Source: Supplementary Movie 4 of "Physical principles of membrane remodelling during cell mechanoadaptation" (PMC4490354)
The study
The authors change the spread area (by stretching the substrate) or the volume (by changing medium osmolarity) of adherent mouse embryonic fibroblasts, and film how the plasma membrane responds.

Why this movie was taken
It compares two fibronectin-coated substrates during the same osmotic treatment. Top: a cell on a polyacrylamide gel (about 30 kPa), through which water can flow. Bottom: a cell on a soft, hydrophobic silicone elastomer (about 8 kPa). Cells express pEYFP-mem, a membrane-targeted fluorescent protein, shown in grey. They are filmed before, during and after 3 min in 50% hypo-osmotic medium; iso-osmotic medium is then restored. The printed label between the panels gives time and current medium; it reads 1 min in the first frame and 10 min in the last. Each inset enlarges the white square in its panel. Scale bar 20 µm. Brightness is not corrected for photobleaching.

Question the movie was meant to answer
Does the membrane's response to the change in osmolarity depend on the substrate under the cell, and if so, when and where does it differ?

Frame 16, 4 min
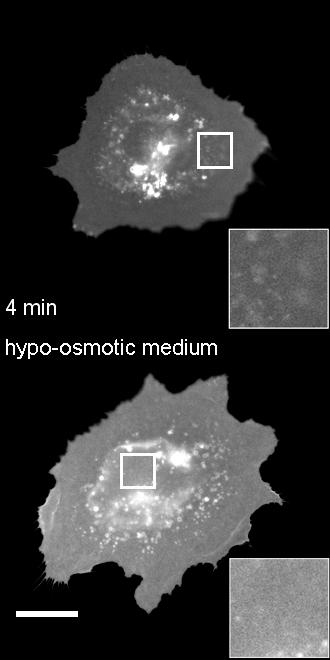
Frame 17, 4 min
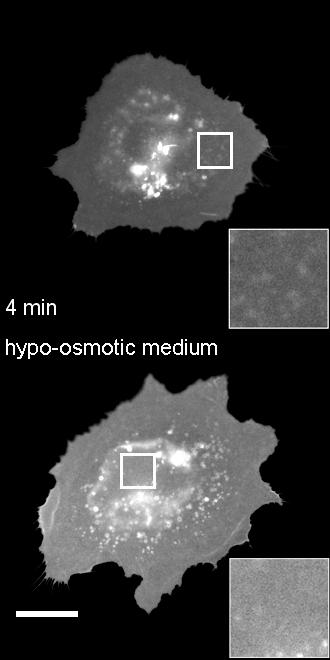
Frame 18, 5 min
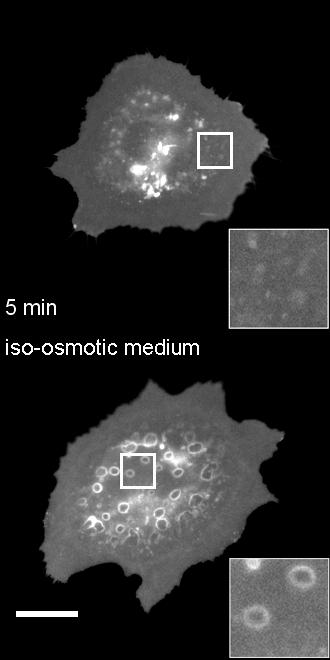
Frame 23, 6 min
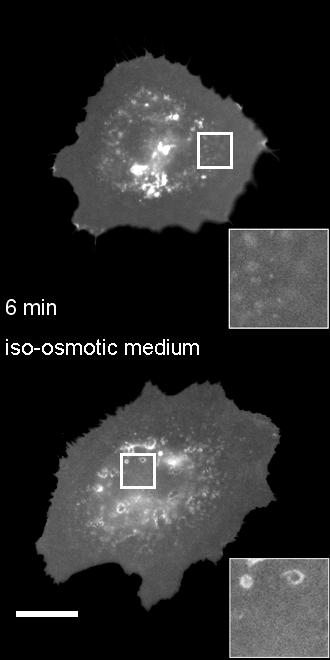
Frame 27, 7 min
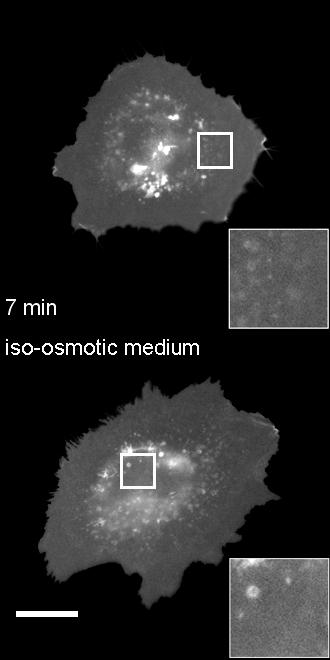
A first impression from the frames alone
Pockets seem to coarsen before they collapse: some merge or grow while neighbours fade. Frames: two adjacent pEYFP-mem rings below the nucleus in frame 18 are replaced by one larger, elongated ring in frame 19. In the box, the upper ring enlarges through about frame 22 while the lower one becomes gapped from frame 20 and disappears. Established: connected fluid-filled cavities under unequal pressure can exchange fluid, so that some grow at the expense of others. Inference: the pockets may share a thin film of water between membrane and elastomer, so that they compete rather than drain independently. Local adhesion would then set which pockets win. The background describes pockets that form and are resorbed, not exchange between them.

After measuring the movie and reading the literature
Two water pockets merge, but no proven competition
Under one fibroblast on silicone returned to normal medium, one pair of touching water-filled pockets becomes a single pocket between two frames, but we found no sign that pockets grow by draining their neighbours.

The tests that would show water passing between pockets (trapped dye, 3D volumes, 1 s imaging, adhesion labels) cannot be run on this movie. What follows is about outlines only.

When this fibroblast on silicone goes back to iso-osmotic medium, water leaving the cell is trapped beneath it and lifts the membrane into pockets. The reader proposed that the pockets coarsen: some merge, and some grow at their neighbours' expense.

One merger is real as an image event, in one cell. Two touching rings below the nucleus in frame 18 are one ring in frame 19. Their shared wall drops from 239 to 146 grey levels while most of the outer wall stays bright. Sharpness and brightness barely change, and blurring frame 18 does not remove the wall. Footprint is roughly conserved, 179 to 191 pixels squared. Membrane held down between two domes may have let go; a strand crossing one pocket, then released, would look similar. Another close pair in the same cell stays separate.

Competition is not supported. In the box, the upper pocket grows from 294 to 423 inset pixels squared by frame 20, then shrinks; it does not grow through frame 22. The lower stays level within error meanwhile, and is lost as the upper shrinks. All 10 rings still traced at frame 20 are larger than at frame 18, three of which are no longer traced one frame later. Neighbours show a weak opposite trend that is not significant (-0.24, p=0.36, n=11). Refocusing at 19-20 may account for some growth, and a coarser trace of the upper ring shows no rise at 18-19. Exchange is not excluded.

None of three other movies shows a clear merger. All 13 rings in Movie 3 and all 7 in the Movie 7 control that could be traced over the first two frames shrink, so early growth is not general either. In Movie 5, where water comes from a relaxing gel, 6 of 6 measured close pairs keep a bright wall over six frames. Contact alone does not ensure fusion; why is untested.

The source paper reports fast formation, then resorption, with rings enlarging in Supplementary Fig. 3, and ascribes collapse to leakage to the bath. Fig. 3a shows this cell at one post-shock time. I found no mention of merging or exchange in the passages read. Blisters under osmotically shocked vesicles are known to coalesce and collapse, with stable close pairs common, and coarsening of basal vacuoles has been modelled. What remains new is a single live-cell example of a known kind.

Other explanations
1. Competition or Ostwald-like exchange through a shared film (about 10%). For: upper box pocket gains 44% while the lower does not; non-significant negative neighbour correlation; dextran enters pockets, so the gap is leaky. Against: the lower pocket does not measurably shrink during that gain, and is lost as the upper shrinks; 10 of 10 traced rings are larger at frame 20. Not excluded: footprints are not volumes.
2. Focal change through domes (about 15% as the full account of growth; under 5% for the pair). For: refocus at 19-20; the small-panel trace shows no 18-19 rise in the upper ring. Against: the inset fit shows +17% at nearly constant focus; blur changes the upper ring by 6% or less.
3. One pocket crossed by a fibre, fold or adhesion that let go (about 20%; overlaps the main account). For: footprint hardly changes. Against: two rounded lobes with a waist in frame 18. Actin and adhesion are unlabelled.
4. Display or compression artefact (under 3%). No near-duplicate frames; brightness steady from 18 to 19; neighbouring rings persist.

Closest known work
Nearest: PMC10656516 (opened by passages). Osmotically shocked vesicles on supported bilayers form water blisters lost by coalescence or by collapse, the latter interpreted as Ostwald-like transfer through the adhered gap; simulated neighbours readily fuse, while stable close pairs are common in experiment, attributed to trapped adhesion molecules. It cites the source paper. Same: membrane-substrate water pockets, fusion beside collapse, stable close pairs. Left as new here: one apparent fusion under one living fibroblast.
PMC9944300 (opened by passages): model predicting Ostwald-like coarsening of basal giant vacuoles through competition for membrane; cites the source paper. Differs: theory, perfused endothelial cells.
PMC8445475 (opened by passages): lumen theory with collapse, coarsening and coalescence as alternative fates. Differs: embryos, cell-cell gaps.
PMC4490354 (opened): the source.

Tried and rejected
Simple radial-peak tracing became unstable once rings broke up; replaced by closed-path tracing and, for the box, ring fits with errors. Two of 13 seeds could not be traced. Size-versus-lifetime correlation returned NaN because failed rings were left in; not used. An 'outer envelope' area for the frame-18 pair (63 px2) locked onto a wrong contour; not used. Drift registration is biased by the fixed box; not used. The left cluster near (90-105,515-530) is too irregular to count as a merger. Searches on VLDs returned mainly unrelated vacuole papers. My first draft said 9 of 10 rings were larger at frame 20; the output in a check gives 10 of 10.

